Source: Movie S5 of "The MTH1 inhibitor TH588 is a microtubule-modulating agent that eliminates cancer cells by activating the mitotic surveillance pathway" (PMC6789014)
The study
TH588 was developed as an inhibitor of the enzyme MTH1, but how it acts on cancer cells is disputed. The authors work with H460 human lung cancer cells and, among other tests, film microtubules in living cells before and after adding TH588 or its solvent, DMSO.

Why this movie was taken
It is the solvent control for the matching TH588 movie. An unsynchronized H460 cell expresses EB1-GFP (green), a reporter that labels microtubule plus ends. The same cell is filmed before and after DMSO is added; no TH588 is given. Images were taken on an LSM 880 Airyscan microscope, 2 s apart. The file opens with a title card ("Live cell imaging, Microtubule dynamics, EB1-GFP"); the last frame is a single view. No clock is visible in the first and last frames, and total duration is not stated. Scale bar 10 µm. The treatment is taken from the movie list and file order; the two frames seen do not name it.

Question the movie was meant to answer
How do the EB1-GFP-labelled plus ends move before and after DMSO is added, and is there any difference?

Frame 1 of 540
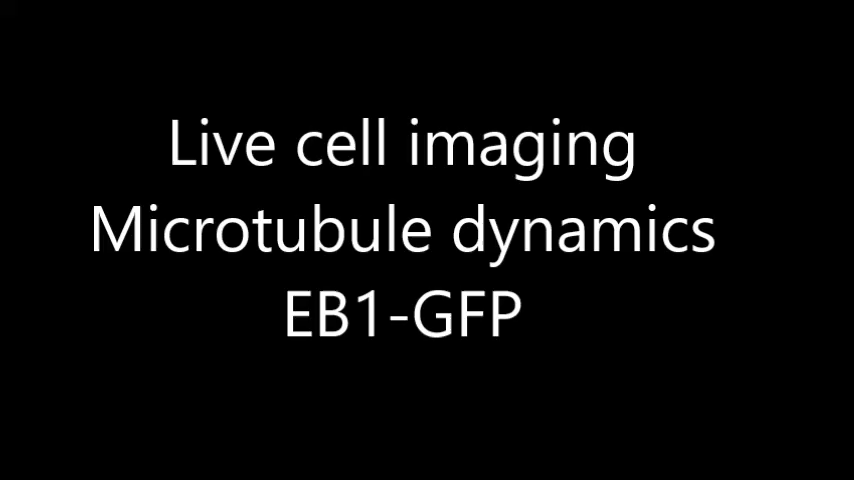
The system is the microtubule network of an H460 lung cancer cell, in which polymers of αβ-tubulin continually grow and shrink, chiefly at their plus ends. Work in many cells shows that GTP-tubulin adds to a growing end and hydrolyses its GTP shortly afterwards. EB1 recognises the nucleotide-dependent lattice just behind the tip, and it exchanges there within seconds. EB1-GFP should therefore form short comets that travel with growing ends at a few tenths of a µm per second (about 0.7 µm/s in DMSO-treated interphase U2OS cells, PMC8657032), and fade when an end pauses or shrinks. The reporter shows growth directly, but shrinkage only as a lost comet. In an interphase cell most comets usually run outward from the centrosome or Golgi, while in mitosis they arise largely around the spindle poles and within the spindle.

The experiment asks whether DMSO alone alters this growth, with the cell serving as its own baseline. If it does not, comet number, speed and direction should persist, so that any change in the matching film could be assigned to TH588 rather than to solvent or handling.

The cell's present state is unknown: this frame is only a title card naming the EB1-GFP assay, so neither its cell-cycle stage nor its comets can be judged yet.

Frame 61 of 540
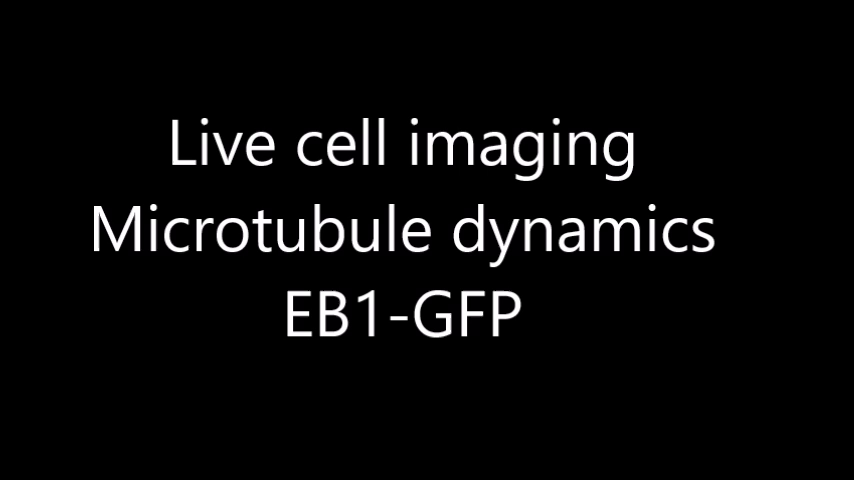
The H460 cell has still not been shown, so nothing can yet be said about how its microtubules grow: the title card naming the EB1-GFP assay is unchanged through frame 61. This stretch carries no biological time. The 2 s imaging interval cannot be applied to these frames, and they count neither as part of the untreated baseline nor as evidence that the plus ends are stable. The cell's cycle stage, the density and direction of its comets, and any response to DMSO all remain open until the first image of the cell appears.

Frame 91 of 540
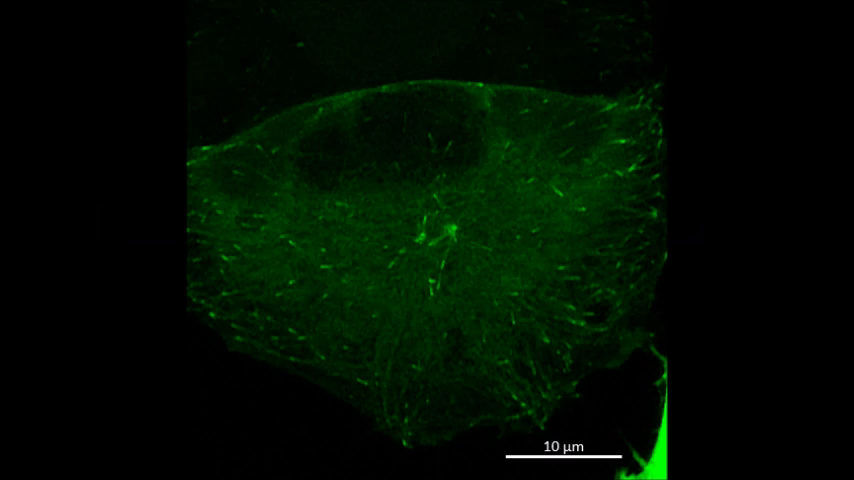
The H460 cell is in interphase, with a radial microtubule array that has many growing ends: it is flat and spread, its nucleus is an intact EB1-poor body with a larger and a smaller rounded part, and no spindle is present. Near the nucleus, EB1-GFP concentrates at two foci about 2.6 µm apart, with short streaks around them. These are probably centrosomes or separated centrioles nucleating microtubules, though one image cannot establish cell-cycle stage from the pair.

Discrete comets, roughly 1 µm long, fill the cytoplasm and crowd toward the cell margins, many aligned along lines toward the edge. Some of these lines converge on two pointed corners of the lower free edge, where faint continuous lines also show, probably EB1-GFP weakly binding the lattice of bundled microtubules. A few comets lie over the nucleus, probably on microtubules passing above or below it. The diffuse cytoplasmic signal fits unbound EB1-GFP, which exchanges with the tips.

Comet shape implies recent growth, but speed and direction need successive images. This is presumably the untreated baseline, although no treatment label is visible. The neighbours differ greatly in brightness, probably through reporter expression, so comparisons should stay within this cell.

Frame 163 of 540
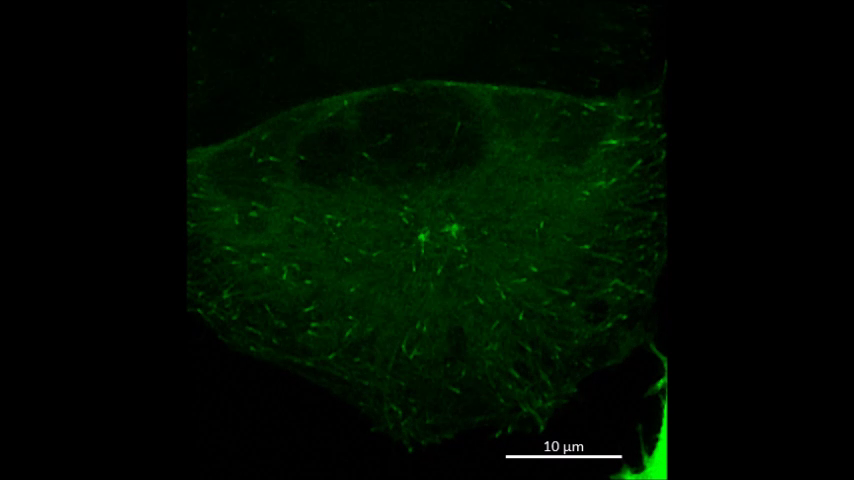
The microtubule array is turning over while keeping its overall layout, as new growing ends replace those that pause, shrink or reach the edge. Successive images, 2 s apart, let individual EB1-GFP comets be followed: most that can be tracked for 8 s or more run outward, from the cell centre toward the margins, at a median of about 0.3 µm per second. Comets stay abundant around the foci, over the nucleus and near the margins. Some run into the pointed lower corners, so the lines seen there are paths of growth and not only alignment.

The two juxtanuclear foci persist while the short streaks around them change, and by now these splay out in a star. That strengthens the reading of them as centrosomes or separated centrioles nucleating microtubules, rather than chance clusters of comets. Their spacing creeps up only slightly, from about 2.6 to 2.8 µm, far less than the poleward separation of a dividing cell, and the nucleus stays intact, so nothing here suggests entry into mitosis.

No treatment label has appeared; this is presumably still baseline.

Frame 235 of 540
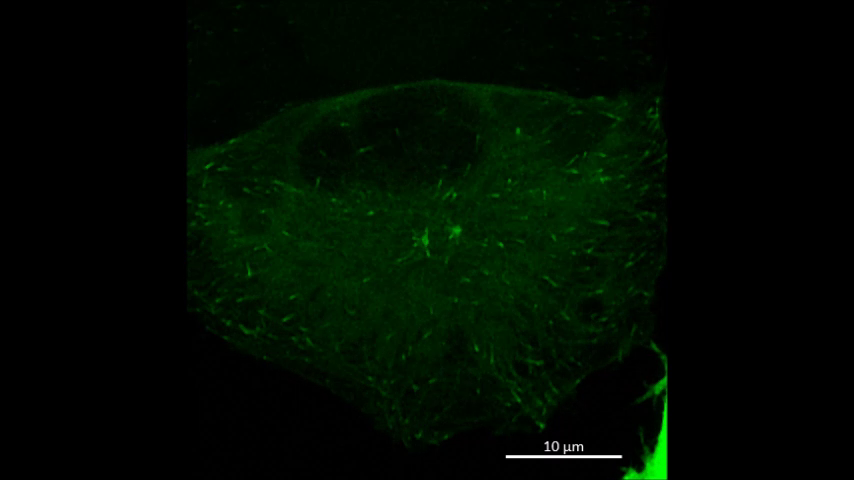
The two juxtanuclear foci keep seeding microtubules, but their output fluctuates: early in this interval EB1-GFP comets radiate in a star that is densest around one focus, then that focus thins out, and short streaks later reappear there. The foci keep a nearly steady spacing of 2.8 to 2.9 µm, as expected of anchored centrosomal material from which individual microtubules start independently. The swings probably reflect chance nucleation and ends growing out of the thin optical plane; they show no sustained trend.

Growing ends remain plentiful at the margins and still run mostly outward, at a median of about 0.25 µm per second. Many lie on centre-to-edge lines, while some along the lower free edge run nearly parallel to it, probably where microtubules bend on meeting the cortex. The region below the foci holds fewer bright comets now, but this also varies from view to view, so it is not evidence of suppressed growth.

The nucleus stays intact, with its smaller part set off from the larger one by an indentation. No treatment label is visible, so DMSO's timing remains unknown.

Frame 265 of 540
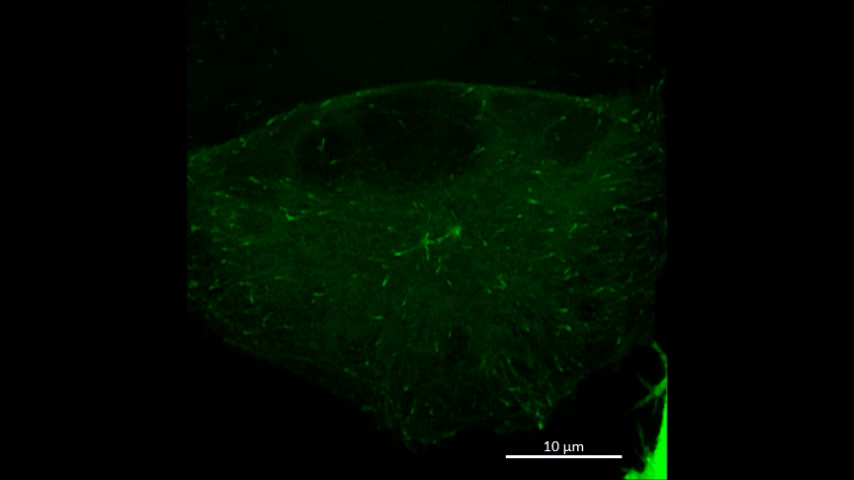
The cell keeps starting new microtubules from the same two juxtanuclear sites, with another surge at both and then an easing, as expected of anchored centrosomal material whose output fluctuates. EB1-GFP streaks around the foci keep changing orientation, from tufts at both to rays pointing toward the lower free edge, and finally to one long ray leading away from one focus and a streak lying between the pair. That streak is probably a comet leaving one focus toward the other, not a forming spindle: the foci stay about 2.8 µm apart and the nucleus is intact.

Comets remain numerous at the margins and some line the edge above the nucleus, so growth continues throughout. Those that can be followed still run outward, at roughly 0.2 µm per second. That is somewhat slower than at the start of filming, but few ends can be tracked over this short stretch, so a real slowing is uncertain.

The smaller nuclear lobe now looks rounder and more distinct, so whether it is a lobe or a separate EB1-poor body is open. No DMSO label is visible.

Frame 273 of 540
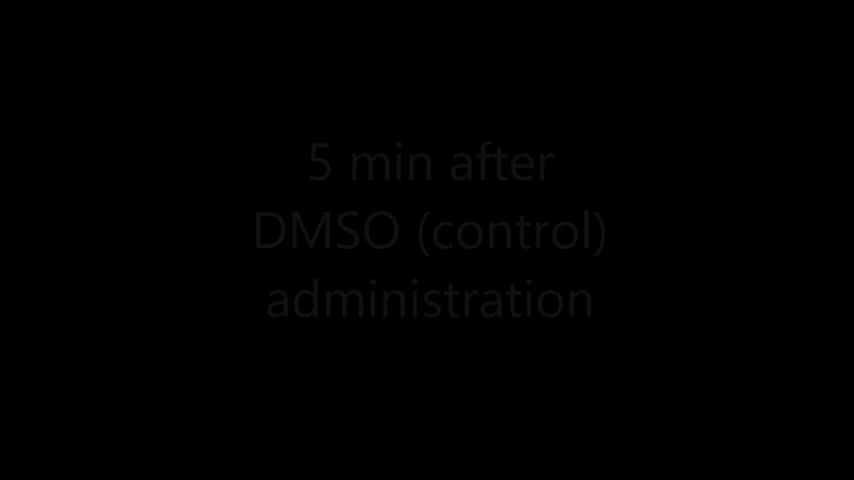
The H460 cell is about to be shown with DMSO on it: a card reading "5 min after DMSO (control) administration" now replaces the cell, so the footage up to here was almost certainly the untreated baseline. The fluctuating output of the two foci, the varying comet density near the margins and the drift in comet speed are therefore the cell's own variability, against which any solvent effect must be judged. The addition itself was apparently not filmed.

DMSO enters cells within minutes, and at high concentrations (around 10%) it promotes tubulin assembly in vitro. Vehicle doses are usually far lower, though the dose here is not given. Comets typically last only seconds to tens of seconds, so those seen before will probably have been replaced. The fair comparison is of comet abundance, shape, speed and layout, and of output from the foci, rather than of individual ends.

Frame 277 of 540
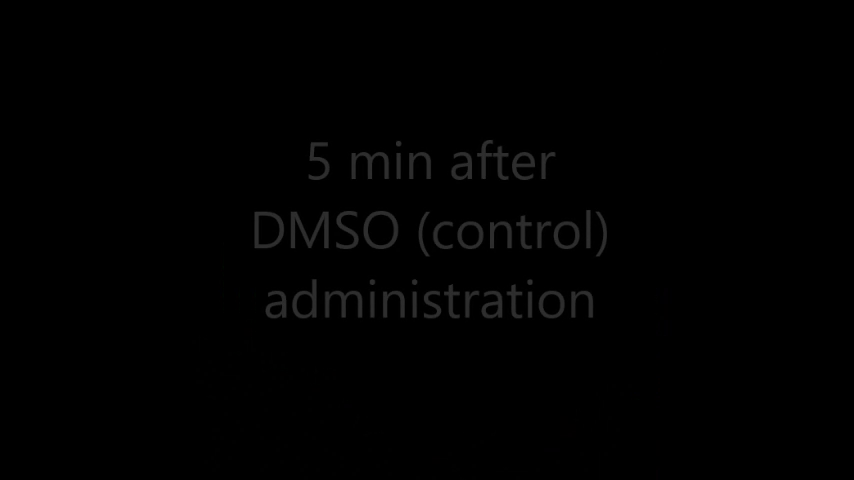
The H460 cell is still out of view, so the interval adds no evidence on how its microtubules grow with DMSO present: only the card "5 min after DMSO (control) administration" is shown, fading in. The brightening belongs to the lettering and reports nothing about EB1-GFP.

The gap the card stands for is biologically long, however. At the growth rates typical of other cells, 5 min would let a plus end cover tens of micrometres, or go through several rounds of growth and shrinkage, so the array that reappears will probably be largely rebuilt. What could carry over is its organisation: the paired juxtanuclear foci, the centre-to-edge layout and the intact nucleus. An early, transient response to solvent that had recovered within those minutes would be missed, so the coming footage can test only for an effect still present at about 5 min.

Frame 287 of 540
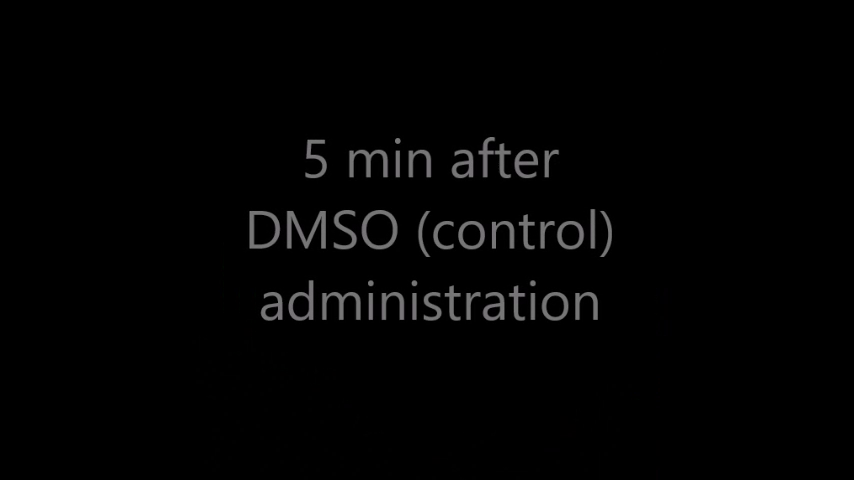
The H460 cell remains out of view behind the card "5 min after DMSO (control) administration", so this interval says nothing new about its plus ends. No EB1-GFP comet, focus or nucleus can be seen, and the brightening text is neither biological time nor a sign of recovering signal. Whether microtubule growth with DMSO present matches the untreated baseline stays open until the cell returns.

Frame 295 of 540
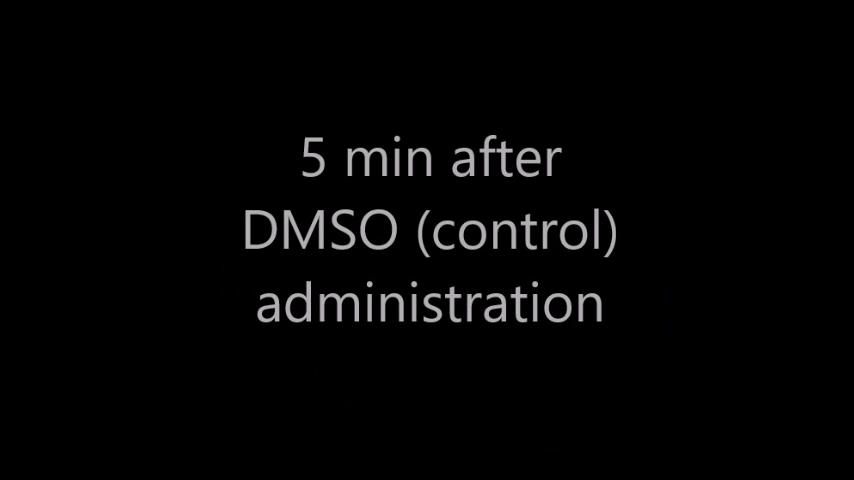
The H460 cell is still hidden behind the card "5 min after DMSO (control) administration", so its microtubules cannot be followed here, and this stretch neither supports nor weakens the idea that plus-end growth persists in solvent. Only the lettering changes; no EB1-GFP comet, juxtanuclear focus or nucleus is visible, and the 2 s imaging interval does not apply. The test therefore still rests on the cell's return: whether EB1-GFP again marks abundant short comets along centre-to-edge lines, and whether the paired foci still seed new ends within the variability of the untreated footage.

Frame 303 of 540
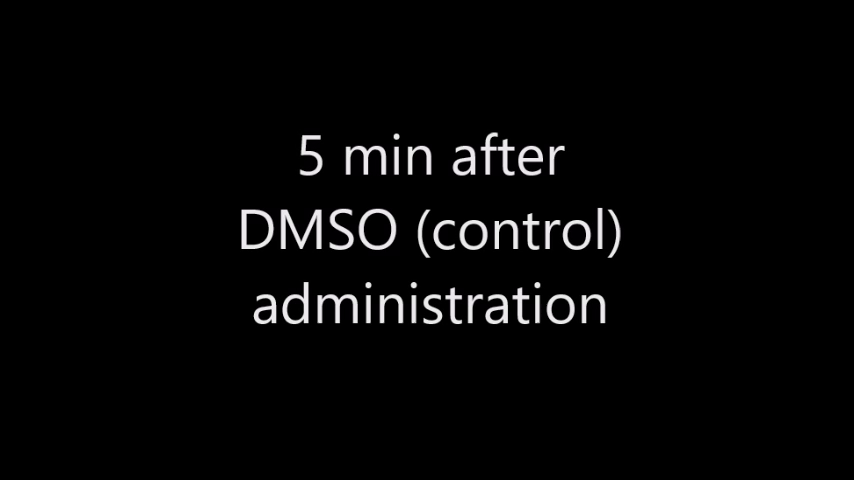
The H460 cell stays out of view behind the card "5 min after DMSO (control) administration", so nothing was learned here about how its plus ends grow in solvent. Only the lettering brightens; no EB1-GFP comet, juxtanuclear focus or nucleus is visible, and this stretch is not biological time. The untreated footage remains the only evidence on this cell's microtubules, and whether their growth is the same about 5 min into DMSO is still untested.

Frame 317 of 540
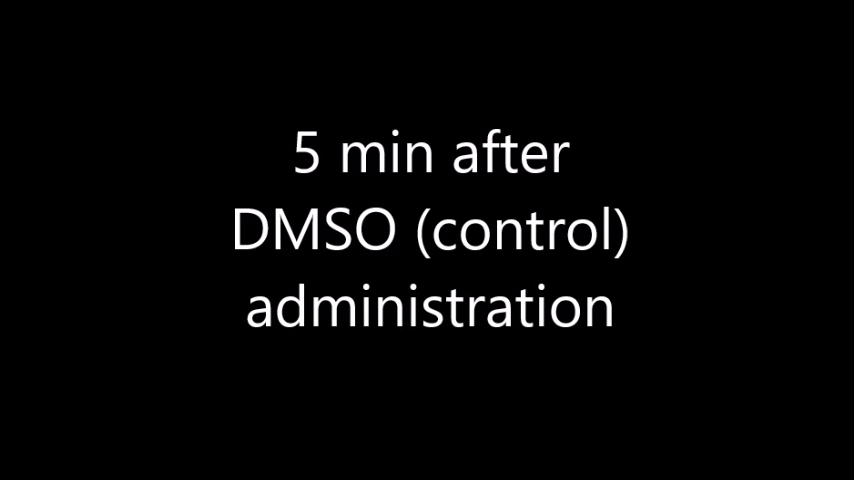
The H460 cell is still not in view, so this interval shows nothing of its microtubules in solvent: the card "5 min after DMSO (control) administration" stays up throughout, with no EB1-GFP comet, juxtanuclear focus or nucleus visible. The lettering's changes are editing, not biology, and add no time to the stated 5 min. Whether plus ends grow in DMSO as they did in the untreated footage therefore remains untested until the cell returns.

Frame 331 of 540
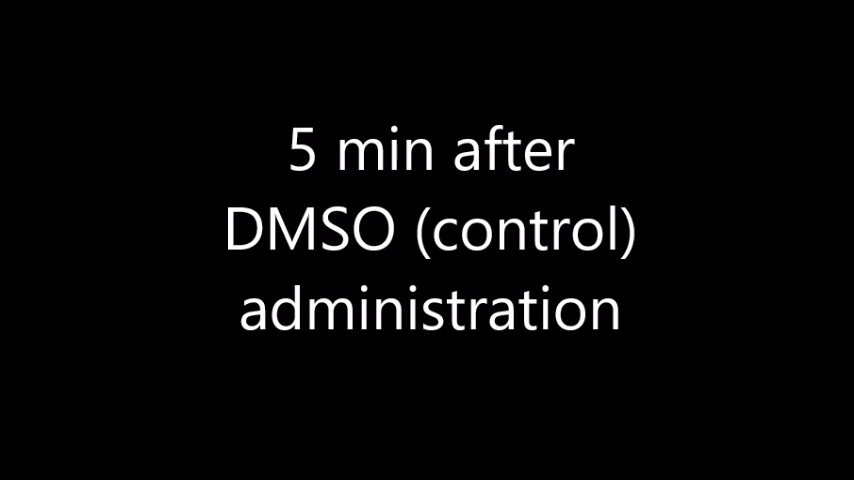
The H460 cell is still out of view behind the card "5 min after DMSO (control) administration", so its microtubules went unobserved over this interval and the comparison of plus-end growth before and after solvent has not yet begun. The slowly enlarging lettering is editing; with no EB1-GFP comet, juxtanuclear focus or nucleus visible, it tells us neither that growth continued in DMSO nor that it changed.

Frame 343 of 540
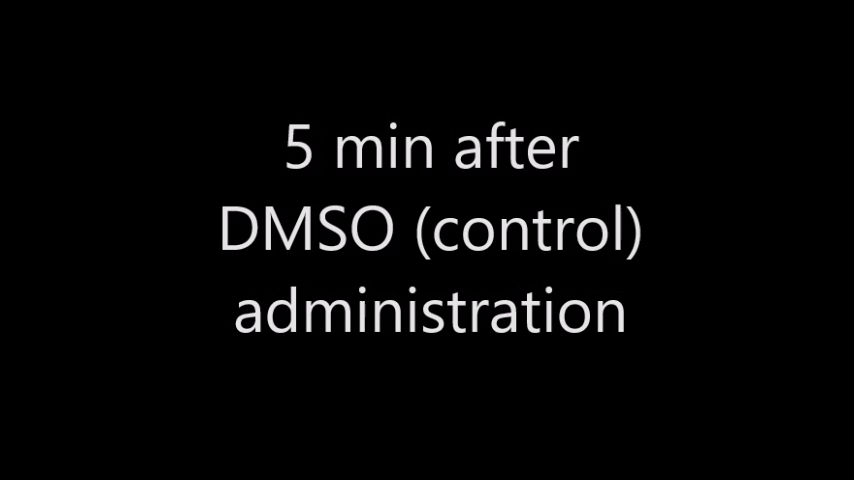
The H460 cell is still out of view behind the card "5 min after DMSO (control) administration", so its plus ends in solvent remain unobserved and the before-and-after comparison has still not begun. The lettering has just started to dim, which suggests the card is ending and the cell may soon return; that fade is editing and says nothing about EB1-GFP signal or bleaching. No comet, juxtanuclear focus or nucleus is visible yet, so neither persistence nor loss of microtubule growth in DMSO can be claimed.

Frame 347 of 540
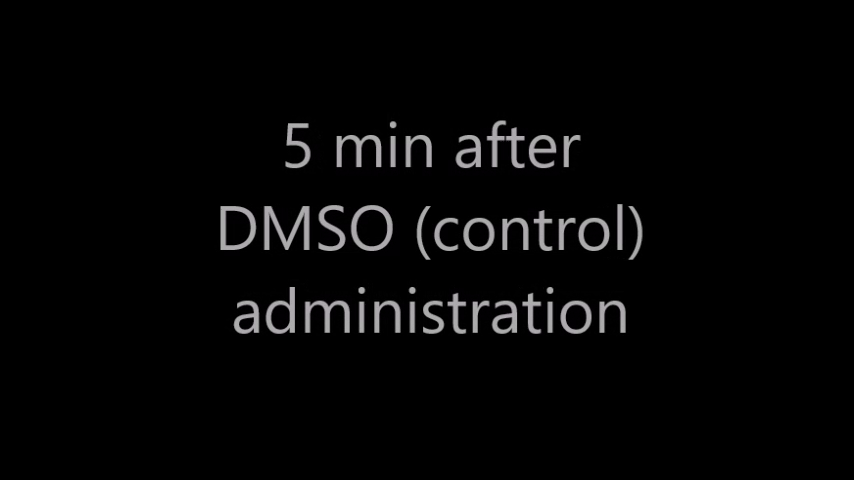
The H460 cell is still hidden behind the card "5 min after DMSO (control) administration", so its microtubules in solvent remain unobserved and the comparison with the untreated footage cannot start yet. Only the lettering changes, dimming steadily, which supports the earlier reading that the card is ending; this fade is editing and reports neither loss of EB1-GFP signal nor elapsed time in the cell. No comet, juxtanuclear focus or nucleus shows through so far, so whether plus ends keep growing about 5 min into DMSO is still open.

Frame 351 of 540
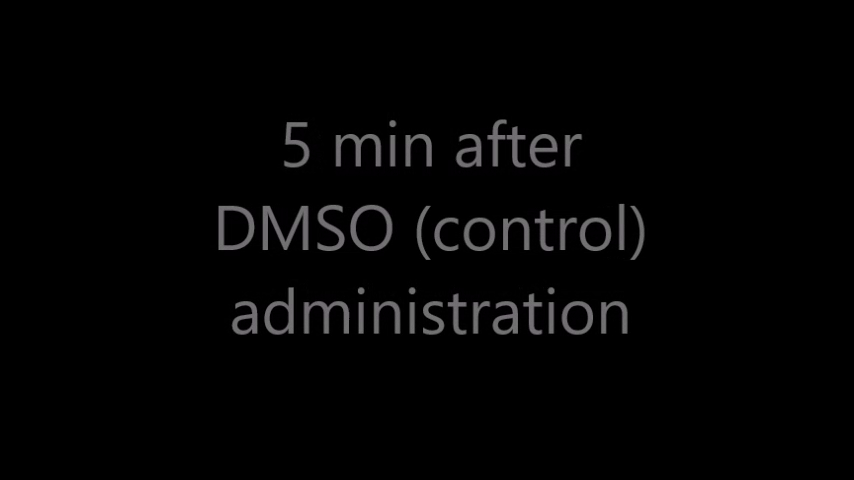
The H460 cell is still out of view, so its microtubules in solvent went unobserved here and the before-and-after comparison has not begun: the card "5 min after DMSO (control) administration" has only dimmed further. That fade is editing, carries no biological time and reports nothing about EB1-GFP; no comet, juxtanuclear focus or nucleus shows through it. Whether plus ends grow about 5 min into DMSO as they did in the untreated footage stays open until the cell returns.

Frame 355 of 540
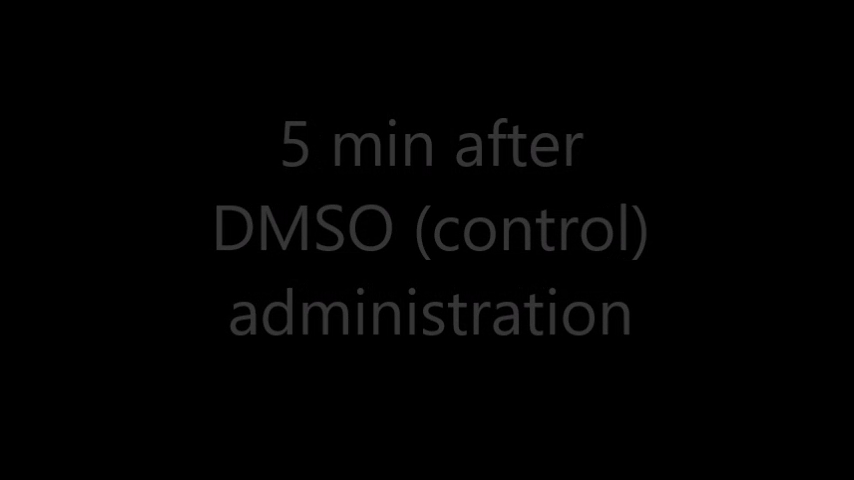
The H460 cell is still out of view behind the card "5 min after DMSO (control) administration", so nothing is added on how its microtubules grow in solvent. The card has now almost faded out, but no EB1-GFP comet, juxtanuclear focus or nucleus shows through it; the dimming is editing, not loss of reporter signal, and adds no time to the stated 5 min. The untreated footage remains the only evidence on this cell's plus ends, and the comparison with DMSO has yet to begin.

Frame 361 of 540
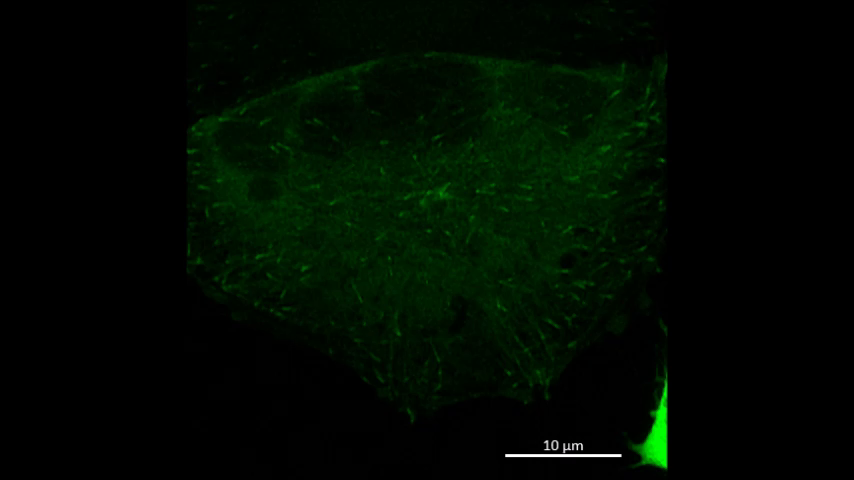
The H460 cell is still growing microtubules about 5 min into DMSO. As it returns to view, EB1-GFP again marks abundant comets roughly 1 µm long through the cytoplasm and at the margins. Since comets fade when growth stops, these ends have probably been growing recently and are not survivors of the untreated footage. Many still lie on centre-to-edge lines, some converging on the same pointed corners of the lower free edge as before. Those corners are probably adhesion sites, where bundled microtubules would guide growing ends; the faint lines there may be EB1-GFP weakly binding the lattice.

One bright juxtanuclear focus with short streaks persists, so nucleation apparently continues. Its partner is now a fainter, diffuse patch beside it, no longer a second bright focus almost 3 µm away. The pair has probably drawn together or tilted out of the thin optical plane during the unfilmed minutes. No spindle is present. The larger EB1-poor areas along the upper side of the cell match those of the untreated footage, so they are not a response to DMSO; without a DNA marker their identity stays open.

This single view argues against gross loss of growth in solvent; comet speed and subtler effects remain untested.

